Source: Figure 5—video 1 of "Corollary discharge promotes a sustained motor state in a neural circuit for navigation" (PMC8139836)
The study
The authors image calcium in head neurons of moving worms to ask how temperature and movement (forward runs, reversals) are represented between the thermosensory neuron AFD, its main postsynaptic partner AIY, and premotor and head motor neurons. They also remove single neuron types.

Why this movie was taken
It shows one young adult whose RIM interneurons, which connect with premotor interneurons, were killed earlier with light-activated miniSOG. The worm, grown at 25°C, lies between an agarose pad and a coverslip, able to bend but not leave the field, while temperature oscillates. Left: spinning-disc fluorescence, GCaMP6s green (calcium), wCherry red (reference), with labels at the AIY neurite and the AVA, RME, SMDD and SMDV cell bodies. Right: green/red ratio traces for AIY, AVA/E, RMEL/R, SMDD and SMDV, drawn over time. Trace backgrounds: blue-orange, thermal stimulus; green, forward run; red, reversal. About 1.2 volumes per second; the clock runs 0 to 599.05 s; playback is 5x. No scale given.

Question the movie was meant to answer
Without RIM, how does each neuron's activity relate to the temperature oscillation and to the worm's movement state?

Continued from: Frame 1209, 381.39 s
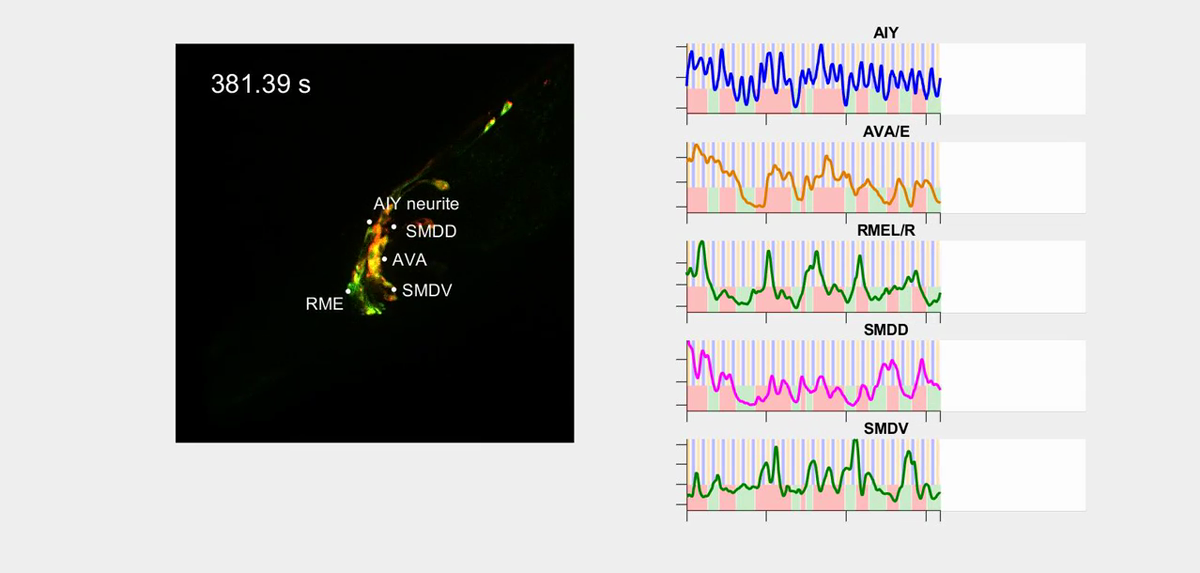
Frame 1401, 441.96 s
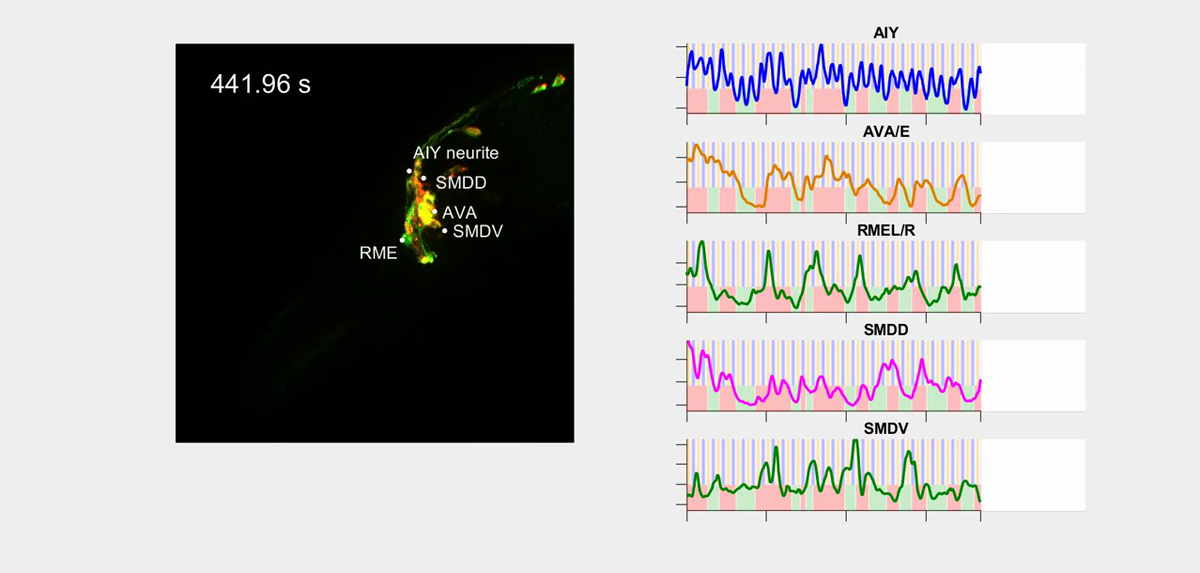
The reversal circuit completes another full on-off cycle. AVA/E bottoms out late in the run, near 387 s, rises from early in the next reversal (about 391-412 s) and peaks around 414 s, near the switch back to a run. By 429 s it is close to its minimum, and it begins to recover as reversal resumes near 431 s. The presumed AVA strand is wCherry-dominated at 391 and 431 s but gains GCaMP6s at 411 s, matching AVA/E and strengthening its identification. Movement coupling therefore persists without RIM.

AIY keeps its thermal rhythm but swings widely, from a peak near 411 s to its deepest trough near 419 s, early in the run. The peak within the run, near 428 s, is lower than the reversal peaks on either side (411 and 440 s), so AIY is, if anything, weaker in the run.

RME peaks near 405 s, before AVA/E, and collapses by 419 s, again a transient within reversal.

SMDD reaches a low near 423 s and stays low to 431 s while the neck is fairly straight, then rises as SMDV falls and the neck bends sharply by 442 s. This supports a role for SMDD in that bend, although the neck also bends near 407 s, when SMDD is only intermediate.

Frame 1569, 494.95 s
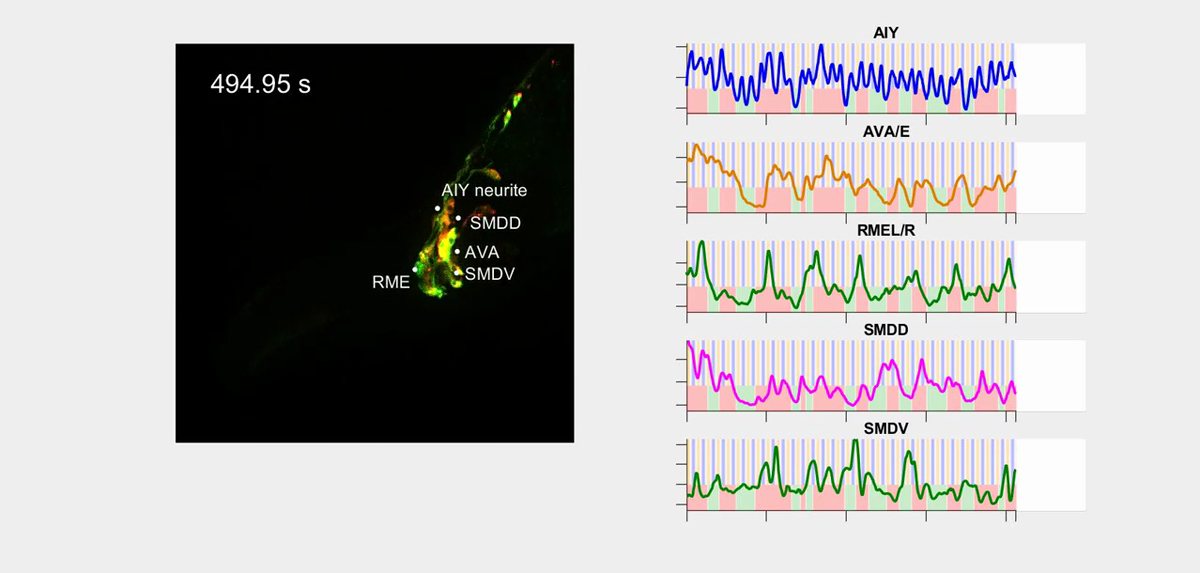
The head circuit passes through a brief run, about 469-477 s, between two reversals, and AVA/E follows it. AVA/E climbs to an intermediate level early in the first reversal, peaks near the switch to the run, dips by about 40% to a trough near 479 s, and rises again by 495 s. This recovery comes within seconds, so late AVA/E recruitment remains occasional without RIM. The presumed AVA strand looks wCherry-dominated at 477 s, close to the AVA/E trough, so the two agree.

AIY keeps oscillating with temperature across both switches. Its later troughs are shallower, but the run neither suppresses nor sustains it.

RME starts rising around the run and surges to a peak near 483 s, about 6 s into reversal, repeating its usual order.

SMDV peaks near 480 s with the neck fairly straight. SMDD then rises as SMDV falls and the neck bends sharply by 485-489 s; by 495 s SMDV has peaked again, SMDD has fallen and the neck is straighter. This supports opposing actions, although the neck also bends near 459 s while SMDD is only intermediate.

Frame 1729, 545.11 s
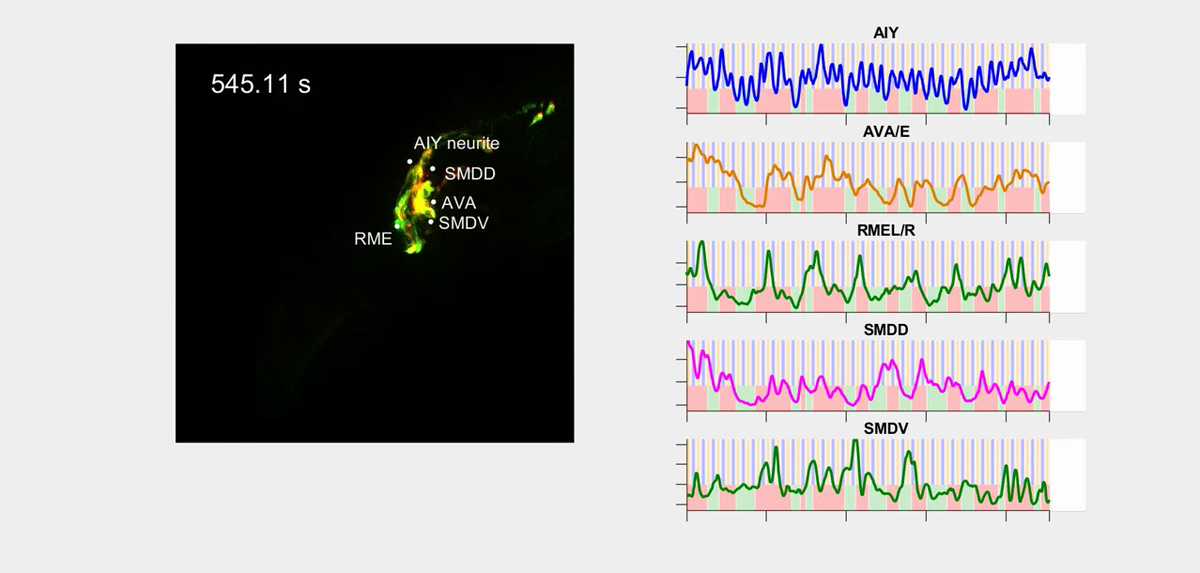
The head-bending motor neurons keep alternating at a quicker pace. SMDV peaks near 494, 511 and 538 s, after the 480 s peak, and is near its floor at 521 s; small SMDD peaks fall in between (503, 523 and 545 s). The SMDV body gains GCaMP6s over wCherry at 511 and 536 s, when the neck is straighter, while bends at 503, 520 and 545 s accompany the SMDD peaks. This supports opposing actions. The intervals (about 14, 17 and 26 s) drift against the 15 s stimulus, so temperature is unlikely to be pacing head bends.

AIY peaks near 502 s and very tall near 518 s, then only weakly around 536-539 s. Its thermal response is therefore not fixed in size; the bend rhythm might also shift neighbouring signal onto its neurite.

AVA/E stays raised until the run at about 522-531 s, falls within it to a trough just after its end, near 535 s, then partly recovers in the next reversal.

RME peaks again near 503 s, about 20 s after its 483 s peak, then weakly near 523 s and strongly near 541 s, mostly together with neck bends. My description of one transient per reversal was too simple.

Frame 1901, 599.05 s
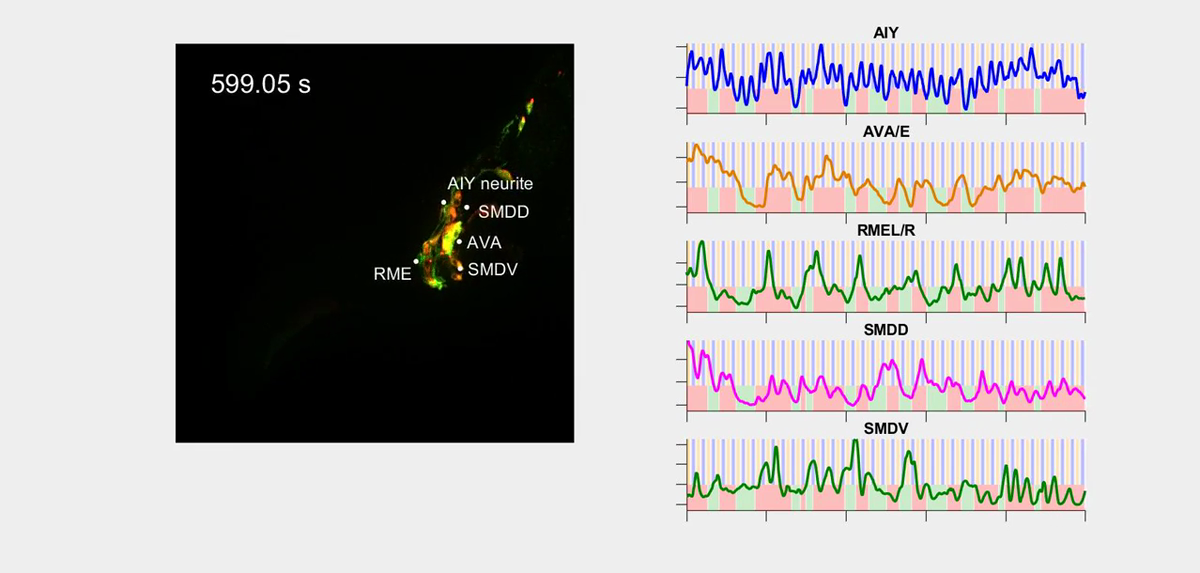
AIY loses much of its activity as the worm keeps reversing to the end. After a peak near 559 s its thermal peaks flatten, and its ratio plunges between about 585 and 590 s to the lower fifth of its range, while the neurite region turns wCherry-dominated. AVA/E stays intermediate and sags only slightly. The drop could reflect weaker thermal drive or slow reporter drift, but a movement switch cannot explain it, since the reversal that began near 531 s is unbroken.

RME surges once more near 562 s, during a sharp bend, then stays quiet in continued reversal, even though a further bend follows near 585 s.

SMDV peaks near 553 and 575 s and rises again at 599 s, with bends between. Intervals of 15-23 s confirm that bending runs on its own irregular cycle, not the stimulus's.

Overall, in this worm AIY mostly follows temperature and has a higher baseline in reversals than in runs, AVA/E loosely follows movement, RME is lower in runs, and SMD activity follows head bending. In the same study's intact worms, AIY and RME are higher in runs and AVA/E separates the two states more strongly. That contrast fits a role for RIM, but one worm per condition cannot establish it.

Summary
The worm's head circuit carries a temperature signal and movement-related signals side by side. AIY, presumably driven by AFD, rises and falls about every 15 s, peaking near each warm-to-cool change, through runs and reversals alike. Its response varies: it peaks strongly near 200 and 518 s, troughs deeply near 162, 238 and 419 s, and fades after 560 s. Its baseline is higher in reversals than in runs (on average about 0.53 against 0.39 of its range).

AVA/E, which from other work promotes reversals, changes more slowly. It stays high through the first run (31-47 s), then is usually higher in reversals and falls in runs, with minima near 100-114, 170, 253, 304, 336, 387, 429 and 535 s. Its rise lags reversal onset by about 15 s after 100 s and 8 s after 300 s, but only 2-4 s after most others.

RME fires in transients, several peaking about 5-6 s into a reversal and collapsing within it, and is low in most runs. SMDD and SMDV often alternate: the neck bends dorsally around SMDD peaks and is straighter around SMDV peaks, although the match is loose.

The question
The movie answers this partly. In this RIM-ablated worm, AIY follows temperature across every movement state and is not suppressed in reversals (traces at 120, 262 and 442 s). About 40% of its fluctuation falls at the stimulus period, against about 9% in the study's intact worm under oscillating temperature, where AIY is much higher in runs. AVA/E follows movement loosely, with no thermal rhythm (120 and 442 s), and separates the two states less than in the intact worms. RME and the SMD neurons show no thermal rhythm either; the SMD pair relates better to head bending than to run or reversal.

The whole traces at 599 s show these patterns best. These differences fit RIM carrying movement state to AIY, directly or through the network; from other work RIM has gap junctions with AVA, AVE and AIY (PMC8570696). One animal per condition, without visible proof of ablation, cannot establish the cause.

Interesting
First, AVA/E twice rises well after reversal begins (near 100 and 300 s). Other premotor neurons may start some reversals. I am fairly sure of the lag, but an intact worm at constant temperature also lags twice, by about 8 and 17 s, so RIM loss need not be the reason. Comparing onset lags across many intact and RIM-ablated worms, with AVA and AVE separated, would test this.

Second, RME's relation to movement looks inverted: here it is lower in runs and often peaks 9-15 s before AVA/E (194 against 209 s; 405 against 414 s), whereas in both intact worms it is high in runs and falls in reversals. RIM may normally shut RME down during reversals, or RME may simply report head bending, which it also follows. I am fairly sure of the contrast, not of its meaning. Aligning RME to switches and head angle across worms would separate these.

Third, AIY's slow baseline moves with AVA/E and RME, and AIY also correlates with neck bending. Weak run-reversal input of reversed sign could do this, or signal from neighbouring processes in the nerve ring. Bending has no 15 s rhythm, so it does not produce the thermal one. Labelling AIY alone would show which. Likewise SMDD could drive dorsal bends or report them, since it is also stretch-sensitive (PMC6010301).

